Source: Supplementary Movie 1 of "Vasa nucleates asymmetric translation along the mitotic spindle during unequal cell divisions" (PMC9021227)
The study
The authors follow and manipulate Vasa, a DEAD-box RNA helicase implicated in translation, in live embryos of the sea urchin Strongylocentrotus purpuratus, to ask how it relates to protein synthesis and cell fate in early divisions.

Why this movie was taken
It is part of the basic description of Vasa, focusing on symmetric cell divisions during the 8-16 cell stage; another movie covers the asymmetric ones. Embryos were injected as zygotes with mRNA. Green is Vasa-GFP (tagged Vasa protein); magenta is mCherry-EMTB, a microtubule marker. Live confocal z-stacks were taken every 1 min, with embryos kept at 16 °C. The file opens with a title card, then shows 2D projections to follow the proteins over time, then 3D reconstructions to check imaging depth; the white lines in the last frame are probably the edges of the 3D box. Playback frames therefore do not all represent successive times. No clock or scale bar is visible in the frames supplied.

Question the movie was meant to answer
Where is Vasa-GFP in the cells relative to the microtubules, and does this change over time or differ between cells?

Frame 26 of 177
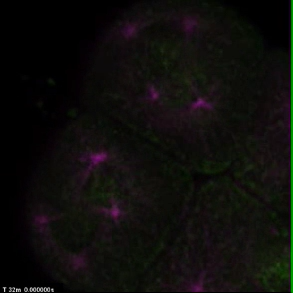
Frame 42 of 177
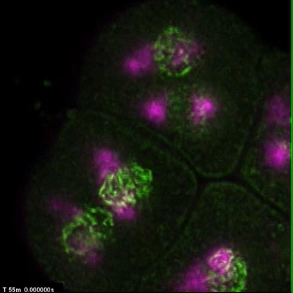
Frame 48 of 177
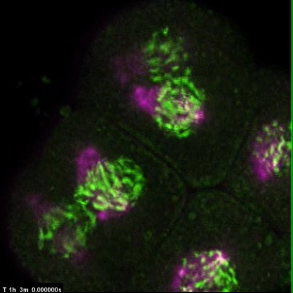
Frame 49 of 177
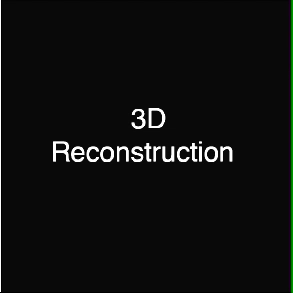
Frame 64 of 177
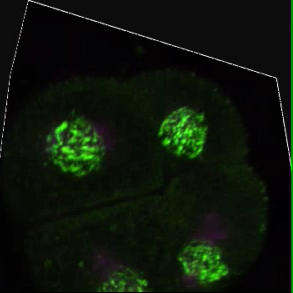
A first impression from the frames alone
Sister nuclei of apparently equal divisions differ in Vasa, and the order of recruitment does not follow brightness. Seen: at 39-46 min the inner daughter nuclei hold a faint Vasa mesh, while their outer sisters look almost empty. At 1 h 0-3 min the inner territories are also larger and brighter. In the upper cell the order at entry is reversed: at 53-55 min the dimmer outer nucleus gains Vasa while the inner one is still faint. Inference: depth or truncation by the stack could dim the outer sister, but dimming alone does not easily explain why it switches on first. How much Vasa a nucleus holds and when it recruits Vasa may be set separately, with a hidden inner-outer asymmetry inside a nominally symmetric division. The outer EMTB foci are also dimmer in interphase, so depth remains a serious rival.

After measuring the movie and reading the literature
Dim sister nucleus enters mitosis first, not always
In one sea urchin embryo, two of two sister pairs had a dim outer nucleus that gained Vasa first, because it entered mitosis one to three minutes earlier; its dimness is probably, but not provably, due to its depth in the image.

What could not be tested comes first. Whether the dim sister really has less Vasa needs raw stacks, an inert green reference and remounting. The available substitute, the microtubule marker, gave a mixed answer.

Seen. In two of two sister pairs of one embryo, the outer nucleus is dimmer in Vasa in late interphase (1.0 and 4.1 above cytoplasm, against 11.9 and 10.2) and ends at 0.43 and 0.39 of its sister. It nevertheless lights up first in both: half its own plateau at 54.0 against 56.9 min, and 51.4 against 53.9 min. The reader had noted the reversal in one cell only.

The order has an ordinary reading. Microtubule signal is excluded from each round nucleus and then floods in, outer before inner in two of two pairs, by about three and one minutes. The early nucleus is entering mitosis early, and the paper already reports that Vasa rises on the spindle at M-phase entry. That marker entry equals envelope breakdown is inferred; why the sisters differ is untested. There is no evidence here of a Vasa-specific clock.

There is also no firm outer-first rule. In Movie 2, one pair is outer-first and one inner-first, making three of four. Vasa onset could not be measured in either dim nucleus there.

The amount is less settled. For depth: 3D views, judged by eye, put the bright and faint nuclei at different depths, with faint foci at the box edge in one frame, and the marker is dimmer in four of four dim sisters. In Movie 1 mitosis the marker falls about as much as Vasa (0.31 and 0.38 at the end). Against: in Movie 1 interphase the marker keeps 0.45-0.79 while Vasa keeps almost nothing in one pair and 0.24-0.51 in the other; the marker ratio drifts with time; in Movie 2 Vasa falls further than the marker in two of two pairs; and cytoplasm around the dim nuclei is not correspondingly dim. Masking by shallow cytoplasm and greater loss of green light could produce all of this, but that is inference.

The paper calls Vasa symmetric in these cells and measures near-equal Kaede-Vasa within symmetric spindles; I found no comparison of sisters a cycle later. Verdict: observation real; order explained by mitotic asynchrony in this embryo; dimness probably optical, about 65%; a true Vasa inequality stays possible, about 20%, and unproven.

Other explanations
(a) Real Vasa inequality between sisters, about 20%. For: the Vasa deficit exceeds the EMTB deficit in interphase (2 of 2 pairs, Movie 1) and in Movie 2 mitosis (2 of 2; brightest 600 px: Vasa 0.46 and 0.31, EMTB 0.64 and 0.42; discs: Vasa about 0.1, EMTB about 0.2 and 0.3). Against: Movie 1 mitosis shows no excess deficit in U and little in L; the source's Kaede A1/A2 on symmetric spindles is about 1.05, n=3, though that is within one spindle, not sisters one cycle later. 
(b) Fixed rule, outer always first, about 5%. 3 of 4 pairs for, 1 of 4 against (Movie 2 upper-left: inner EMTB at about 6-7 min, outer about 8). Chance gives 3 or more of 4 readily. 
(c) Threshold artefact, under 5%: a dimmer nucleus should cross later, and EMTB agrees in 2 of 2. 
(d) Outer nucleus moving in z at onset, about 10%, not excluded: tracks shift by tens of pixels, the EMTB ratio drifts, no z data. Ring formation and EMTB entry argue against it as cause of the order. 
(e) Failed cytokinesis, two nuclei in one cell, about 10%: no furrow from the front; a tilted view shows a separate lobe for one Movie 1 pair; the other is undecided.

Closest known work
Nearest opened: PMC9021227 (source). Same: Vasa recruitment at M-phase entry, equality on symmetric spindles. Left as new: only that sisters of a nominally equal division can differ by 1-3 min (4 of 4 pairs differ, 2 movies). PMC12925329 (opened, passages): Vasa, TDRD and Piwi on spindle and perinuclear; nothing found on sister timing. PMC12756454 (opened, passages): gross division asynchrony above 10 C in another urchin; no sister pairs. PMC9598784 (opened, no matching passage). PMC11456528 (abstract only): up to about 70% confocal signal loss with depth, in glioblastoma clusters. PMC5319837 (abstract only): asynchronous ascidian divisions between lineages.

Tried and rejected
Repeated frames: only title frames identical within the 2D part. Saturation: negligible. The 3D half appears to be the same embryo (same bright speck, same entry order, frames 148-160) and is not counted as a repeat. Fixed thresholds were replaced by own-plateau times. Not done: jittering of hand-placed discs, 3D plate measurements (perspective and opacity uncontrolled), z positions from parallax. Positive controls: EMTB entry found in 4 of 4 Movie 1 and 4 of 4 Movie 2 nuclei; Vasa entry in 4 of 4 and 2 of 4. Withdrawn from my first draft: that Vasa and EMTB share one dimming factor throughout; this holds only in Movie 1 mitosis.

